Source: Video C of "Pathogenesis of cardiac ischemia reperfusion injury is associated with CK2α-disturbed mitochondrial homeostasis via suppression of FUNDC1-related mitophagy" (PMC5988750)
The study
The authors use mice, including cardiac-specific knockouts, and primary mouse cardiomyocytes to test what CK2α does in the heart during ischemia reperfusion. In culture, the injury is mimicked by 45 min of hypoxia followed by 6 h of reoxygenation (HR), and CK2α is silenced with siRNA.

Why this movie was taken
It is one of four videos (A-D) monitoring spontaneous contraction of primary cardiomyocytes isolated from wild-type mice, with or without CK2α siRNA, in the HR experiment. The caption says only "Video C", so which treatment this file shows is not stated; it may be a control siRNA or CK2α siRNA culture, with or without HR. Single panel, apparently transmitted light, with no fluorescent marker described and a brownish image tone. No clock or scale bar is visible in the frames supplied; frame interval and scale are not given, and many of the 1789 frames are duplicates (about 421 distinct).

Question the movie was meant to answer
Do the cells in this culture contract spontaneously, and if so, where in the field, how regularly and how strongly?

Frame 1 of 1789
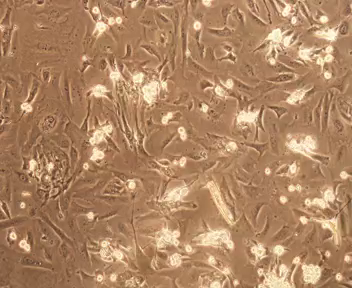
This is a primary culture of mouse heart cells, in which cardiomyocytes can beat without a nerve. Membrane depolarisation opens L-type calcium channels, the entering calcium releases more from the sarcoplasmic reticulum, and myosin shortens the sarcomeres until calcium is pumped back. Gap junctions can pass the beat to coupled neighbours. Mitochondria supply the ATP for both contraction and calcium removal, so hypoxia-reoxygenation, which damages them, can weaken or disorganise beating. In other work, FUNDC1 marks damaged mitochondria for removal and CK2 phosphorylation at Ser13 restrains it [PMC8797154], which is why CK2α silencing might affect contraction. This file's treatment is not stated.

The culture is mixed. Many cells have attached and spread into thin spindles or polygons, and faint, very flat cells fill much of the space between them; some are probably fibroblasts, which shape alone cannot settle. Elongated cells run in parallel from a dense, bright cluster, and a granular, multilayered colony lies nearby; both could be beating units. The refractile rod resembles an adult-type myocyte, perhaps no longer viable. Single rounded cells may be dying or poorly attached, but they occur in ordinary primary cultures and do not prove HR injury. The bright clumps could equally be living myocytes piled on one another. One still frame cannot show whether anything is contracting.

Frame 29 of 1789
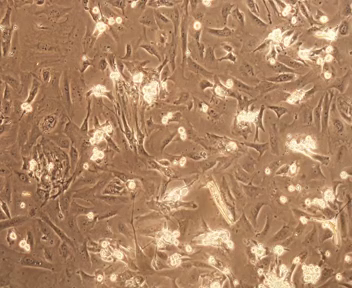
The cardiomyocytes are beating: nearly one whole contraction passes through this stretch. At its start the clumps at the edge opposite the colony, called the far clumps here, and the spiky clump between them and the parallel cells are already shortened. The bright cluster at the head of the parallel cells, the colony and the clump near the tip of the fine process then shorten within a few distinct images. All of these relax, or mostly relax, by about frame 25, just as the mass beyond the rod-shaped cell begins its own contraction.

This is a small movement, about a tenth of a rounded cell's width at most, which is why still images look alike. Each group pulls in on itself and releases, as expected when released calcium lets myosin shorten sarcomeres and is then cleared. The ordered start suggests that excitation passes between groups, probably through gap junctions, although calcium and voltage are not shown. The thin cells between the groups barely move and may be fibroblasts. The rod-shaped cell keeps its length.

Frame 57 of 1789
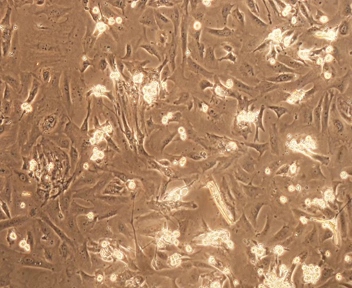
The culture finishes relaxing and enters the pause between beats. The mass beyond the rod-shaped cell and the clump beside it, last to shorten, release within a few frames of the start. The bright cluster and the colony's neighbours complete a slower tail of lengthening, after which every group holds its shape.

The fast shortening and slower, tailing release are typical of heart muscle: calcium floods the myofilaments quickly, but lengthening waits for it to be removed, chiefly by the ATP-driven SERCA pump and the sodium-calcium exchanger. That all the groups let go fully means that enough calcium is cleared for cross-bridges to detach, so none is locked in contracture. The stillness here is therefore diastole, not loss of excitability. The rounded cells neither detach nor bleb, so no cell death is seen progressing.

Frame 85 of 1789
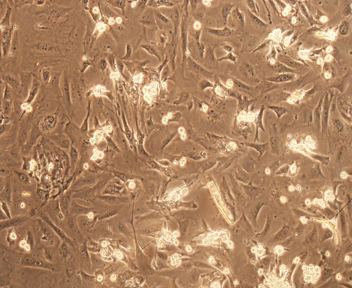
The culture is in the pause between beats. The colony, the bright cluster with its parallel cells and the scattered clumps all hold their relaxed lengths throughout, with no group twitching on its own.

The pause is a working part of the cycle. Calcium has returned to the sarcoplasmic reticulum, the membrane channels recover from inactivation, and whichever cells act as pacemaker drift toward threshold; none of this is visible directly. No small extra contraction intrudes, as might be expected if overloaded calcium stores were leaking in waves strong enough to move cells. The groups also show no slow shortening, so no contracture of the kind that calcium overload or ATP loss can cause after reoxygenation is developing in them.

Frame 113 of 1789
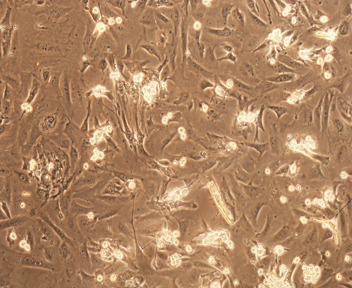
A new beat starts near frame 103, ending the pause. The far clumps and the spiky clump shorten first, and the bright cluster, the lower part of the parallel cells, the colony and the clump near the fine process follow by about frame 106. At the last frame these groups are close to full contraction, while the mass beyond the rod-shaped cell is still relaxed.

The bright cluster began its previous contraction near frame 4, so one cycle takes about 100 frames of the file. Shortening is nearly complete within one or two distinct images, as expected when calcium release throughout each cell is triggered by an action potential. The recurring order suggests a pacemaker on the far side and conduction toward the colony, possibly along cells too thin or too weak to move visibly. An alternative is several groups with similar rhythms of their own, which one beat cannot exclude.

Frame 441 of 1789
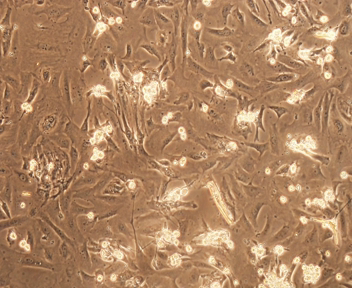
The culture beats repeatedly and fairly regularly. The bright cluster relaxes from the earlier contraction and then contracts again near frames 208, 316 and 421, so cycles last about 102 to 108 frames. The colony, the parallel cells and the clump near the fine process join each beat. At the last frame the bright cluster is still shortened and the colony is half relaxed.

The order is consistent: the far clumps lead the bright cluster by about 5 to 15 frames, and the mass beyond the rod-shaped cell trails it by about 9. Such repeatable delays fit a wave from one dominant pacemaker better than separate rhythms. In the sinus node, the fastest group entrains the rest through gap junctions [PMC9541716]; something similar may happen here. Between beats every group regains its relaxed length, so calcium is cleared well enough each time and no contracture builds up.

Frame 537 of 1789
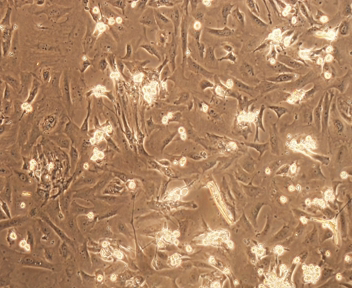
The culture relaxes, pauses and begins its next beat. The bright cluster lengthens by about frame 448, and all groups then rest until about frame 523, when the far clumps contract. The spiky clump follows near frame 532. At the last frame these are shortened, while the bright cluster, the colony and the clump near the fine process are still relaxed.

This moment shows the spread of the beat most plainly: the far side is contracting before the side nearest the colony has begun. The delay, close to 15 frames, is longer than in the preceding beat, so conduction between the groups may have slowed, or the two sides are less tightly coupled. Flat, non-moving cells lie between them. If they are fibroblasts, they could carry current weakly through gap junctions and delay the wave, but their identity and coupling are not tested.

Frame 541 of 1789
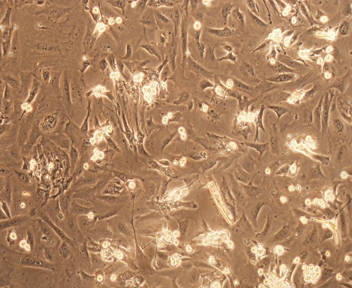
The bright cluster, the colony, the lower parallel cells and the clump near the fine process all contract within these few frames, going from relaxed to near full shortening in about one distinct image. The far clumps, which led this beat, are already relaxing. The mass beyond the rod-shaped cell is only beginning.

The beat therefore passes across the field as a travelling event, with one side letting go as the other pulls. Within the receiving groups the onset is almost simultaneous, so coupling inside each cluster seems tight and the main delay lies between clusters. The spread polygonal cell also pulls slightly inward, while the rounded cell attached to it stays nearly still, so the spread cell is probably a myocyte or is being tugged by one. The oval cell above the colony hardly moves.

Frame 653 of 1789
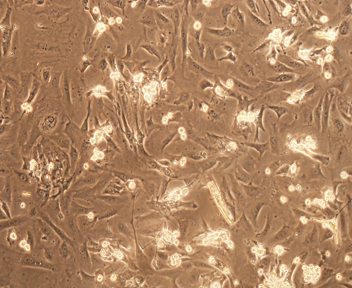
One beat ends and another starts, this time from a different place. The mass beyond the rod-shaped cell completes the earlier contraction and the bright cluster relaxes by about frame 562. After the pause, part of that mass, formerly a follower, contracts first, near frame 628. The bright cluster and the colony follow near frame 652, about 114 frames after their last onset. At the final frame both are shortened; the spiky clump has not started and the far clumps remain relaxed.

The earliest visible mover has therefore shifted. Several groups probably have their own pacemaking ability, and whichever reaches threshold first can lead. In other cardiomyocyte monolayers, one to about three initiation sites drive the culture and the leader can change [PMC4452796]. The lead of about 24 frames is long, so the mass may instead have fired on its own rather than driven the bright cluster.

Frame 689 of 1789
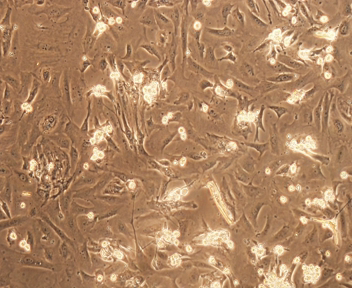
The beat finishes spreading, and the culture relaxes. The spiky clump, the clump near the fine process and the cells beside the rod shorten near frame 658, after the bright cluster and the colony, which reverses the usual order. The colony is released by about frame 661 and the others by about frame 682. All groups are at rest by the final frame.

The far clumps do not contract at all in this beat, although they led the earlier ones. Either the wave failed to reach them, or they were not excitable when it came. This fits a lead from another site with conduction block toward the far side; poor coupling through thin bridges, or cells still refractory from an earlier unseen depolarisation, are possible causes. A dropped beat in one group while others contract fully points to patchy conduction, rather than general loss of contractile force.

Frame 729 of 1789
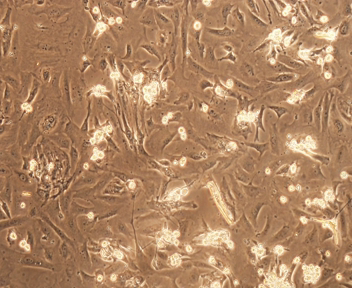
The culture is in the pause between beats, and no group contracts. The bright cluster, the colony, the spiky clump and the far clumps all hold their relaxed shapes. The far clumps, which missed the last beat, do not make a late contraction of their own.

This stillness is ordinary diastole: calcium has been cleared, and the pacemaking cells have yet to reach threshold. That the far clumps stay silent means that their own pacemaking, if present, is not fast enough to fire here or has been reset by a depolarisation too weak to shorten them. The faint changes that remain are gradual and spread across empty areas as well, so they are not muscle movement. Resting length stays constant, with no contracture.

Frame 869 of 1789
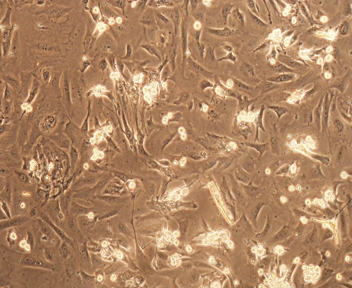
The culture completes a full beat and starts the next. The far clumps contract again near frame 751, the spiky clump near 760, the bright cluster and colony near 763, and the clump near the fine process near 772. All relax by about frame 787 and rest. Near frame 853 the mass beyond the rod-shaped cell contracts, and the far clumps follow near 862; at the last frame the bright cluster and colony are still relaxed.

The far clumps have thus recovered their lead over the bright cluster after skipping a beat, so their silence was a passing failure of excitation or conduction, not loss of contractility. The mass, which at first trailed the bright cluster, now shortens well ahead of it. This drift in timing suggests that it runs on its own pacemaker and is only weakly tied to the others, since a purely driven follower should keep a fixed delay.

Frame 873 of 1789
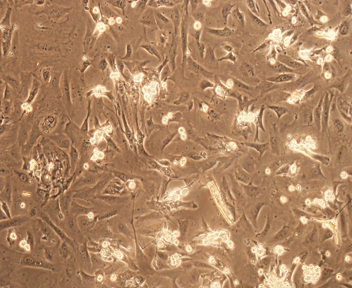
The beat reaches the bright cluster and the colony, which contract within these few frames; the lower parallel cells and the spiky clump shorten with them, and the clump near the fine process is partly shortened. The mass beyond the rod-shaped cell, which contracted earlier, relaxes.

Most of the shortening again happens in about one distinct image, so the upstroke is fast and nearly synchronous within each group. This is the behaviour expected of coupled cardiomyocytes, and it supports reading the colony and the bright cluster as contractile muscle rather than heaps of debris or fibroblasts, although no muscle marker is shown. The opposite movement of the mass in the same frames shows that this is not a shift of the whole dish or of focus.

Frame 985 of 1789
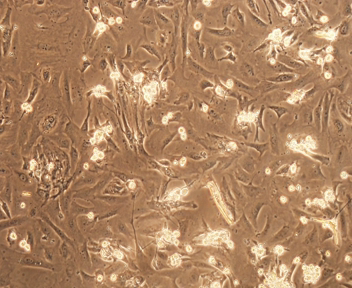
The culture relaxes, rests and contracts again. The bright cluster and colony let go by about frame 898 and stay relaxed until about frame 982, some 111 frames after their previous onset. At the last frame they are shortened again, while the clump near the fine process is only starting.

The order is the mass beyond the rod-shaped cell and the far clumps near frame 967, the spiky clump near 973, then the bright cluster and colony. The steady cycle length suggests a stable dominant pacemaker, probably on the far side, with the wave passing toward the colony. The size of shortening in the bright cluster and colony resembles earlier beats, so contractile output is not visibly fading. That requires continuing supply of ATP for both cross-bridge cycling and calcium removal, but the reserve behind it cannot be judged from motion.

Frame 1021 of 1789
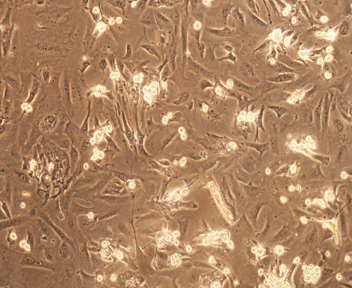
The beat completes and the culture relaxes. The clump near the fine process shortens near frame 988, just after the bright cluster and colony. The colony then releases first, by about frame 1000, and the bright cluster and lower clump by about frame 1012. By the last frame every group is back at its resting length.

Groups that contract together do not relax together: the colony's shortening is briefer than the bright cluster's. Differences in action-potential length, in the speed of calcium removal, or in how firmly the cells are anchored could each produce this. Relaxation again ends in a slow tail rather than an abrupt stop, consistent with gradual clearing of calcium and elastic recoil of the stretched surroundings. The rounded cells sitting among the groups stay attached.

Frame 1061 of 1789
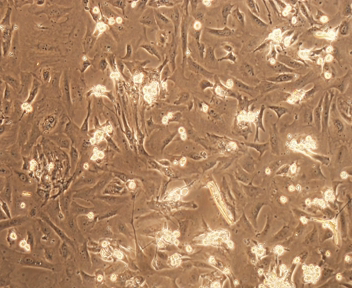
The culture rests between beats, and no group contracts in this stretch. The bright cluster, the colony, the far clumps and the mass beyond the rod-shaped cell all keep their relaxed lengths.

This quiet is the diastolic part of the cycle and is no sign of failure. Contraction occupies only about a fifth of each cycle in the bright cluster, so a stretch of this length can easily fall between beats. The long rest gives the sarcoplasmic reticulum time to refill and channels time to recover, which may help each beat to reach a similar size. Slow changes of texture in the colony are also found in empty areas and are not muscle movement. The groups show no creeping shortening or new rounding, so adhesion is holding and no contracture is visible.

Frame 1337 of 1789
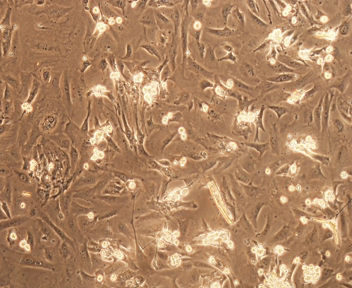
The culture keeps beating but its rhythm and order become less regular. The bright cluster contracts near frames 1102, 1225 and 1318, and it is half relaxed at the last frame. In the first of these the far clumps contract only near frame 1123, after the bright cluster, instead of leading it; by the third they again contract slightly ahead of it.

The leading site therefore moves from beat to beat. The late contraction of the far clumps could be the wave reaching them from the colony side, or a beat of their own. The second contraction is seen in a single held image, because the recording stalls around it, so its exact time, order and strength cannot be read. The mass beyond the rod-shaped cell contracts ahead of the bright cluster, near frames 1081, 1190 and 1306, keeping its separate timing. Each clear contraction is followed by full relaxation, with no contracture or cell loss.

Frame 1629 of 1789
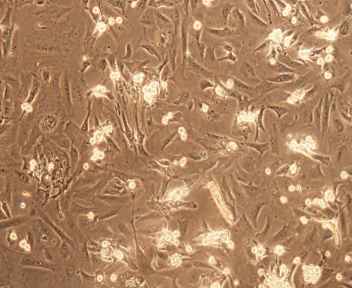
The culture relaxes, beats twice more and begins a further beat. The bright cluster contracts near frames 1435 and 1531. The first appears in only one held image, so its timing and apparent size are uncertain. In the second the far clumps lead, near frame 1522, followed by the spiky clump and then the bright cluster and colony.

Near frame 1612 the mass beyond the rod-shaped cell contracts, and a bright clump beyond the spiky one shortens with it, while the far clumps stay relaxed. At the end of the stretch the colony is still relaxed. The next wave may thus be starting from this side rather than from the far clumps, another change in leadership. Bright-cluster shortening is as large as in early beats, so the muscle is not visibly tiring. Full lengthening after each clear beat shows that calcium removal keeps up.

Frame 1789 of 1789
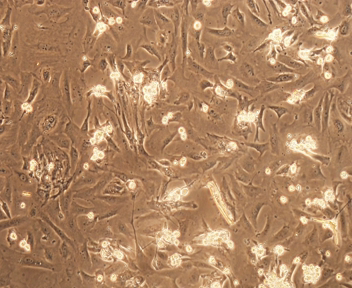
The culture is still beating as the movie ends. The bright cluster and spiky clump contract near frame 1630 and the colony by about 1636, without the far clumps, which skip this beat. After relaxation, the mass beyond the rod-shaped cell contracts alone near frame 1726. The far clumps then contract near frame 1750, and the bright cluster and colony follow near 1756. At the last frame these are almost relaxed, while the mass has contracted again.

The mass beats twice within about 54 frames, while the bright cluster beats once in the same time. It therefore has a faster or less regular rhythm of its own and is only loosely coupled to the rest. The far clumps again miss a beat when they do not lead it, which suggests weak or one-way conduction toward them. Shortening in the main groups remains similar to earlier beats, and no contracture or detachment is seen. The treatment cannot be identified from this.

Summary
Cardiomyocytes beat when depolarisation opens L-type calcium channels, released calcium drives myosin to shorten sarcomeres, and calcium removal lets them relax. This culture beats spontaneously throughout. The bright cluster at the head of the parallel cells contracts 17 times, about every 109 frames (range roughly 93 to 126), counting a beat seen in a single held image. Each contraction starts abruptly, lasts about a fifth of the cycle and ends in a slower tail. The colony, the parallel cells, the spiky clump and the clump near the fine process join nearly every beat. Between beats all regain their resting lengths, so there is no visible contracture.

In most early beats the far clumps lead and the wave passes toward the colony. Later the order varies: the far clumps clearly skip the beats near frames 652 and 1636 and come late near 1102. The mass beyond the rod-shaped cell trails at first, then runs ahead, and sometimes beats on its own. The recording stalls near frames 1225 and 1435, so those beats are poorly timed.

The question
Yes, the culture contracts spontaneously. Movement is visible in about a fifth of the field area, in separate clumps and colonies; the rod-shaped cell and most thin spread cells do not shorten. The rhythm is fairly regular within the main groups but less so between groups. Displacement is small, about a tenth of a rounded cell's width, without visible fading in the bright cluster; force cannot be measured. The file states no real time scale. The other three videos also beat, with typical intervals of about 70 to 84 frames, so this culture is the slowest if all play at the same speed. That could fit HR injury, but this is a guess, as the treatment is not stated.

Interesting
1. The leading site changes between beats, and the far clumps drop out when another site leads. Competing pacemakers with patchy, perhaps one-way, conduction would explain this; other cardiomyocyte monolayers show one to about three initiation sites [PMC4452796]. The change in order is fairly sure, the cause is not. Voltage or calcium mapping, with connexin-43 staining, would test it.

2. The mass beyond the rod-shaped cell drifts from trailing to leading and twice contracts far ahead of the others. It probably has its own pacemaker and is weakly coupled. Confidence is moderate. Cutting the cell bridges, or blocking gap junctions, should leave its rhythm unchanged if so.

3. The beat is slow but shortening in the bright cluster does not visibly decline, which suggests that pacemaking or excitability is more limited than contraction. Confidence is low. Electrical pacing at a faster rate would show whether the myocytes can follow, and mitochondrial potential measured with it would show whether energy supply sets the limit.

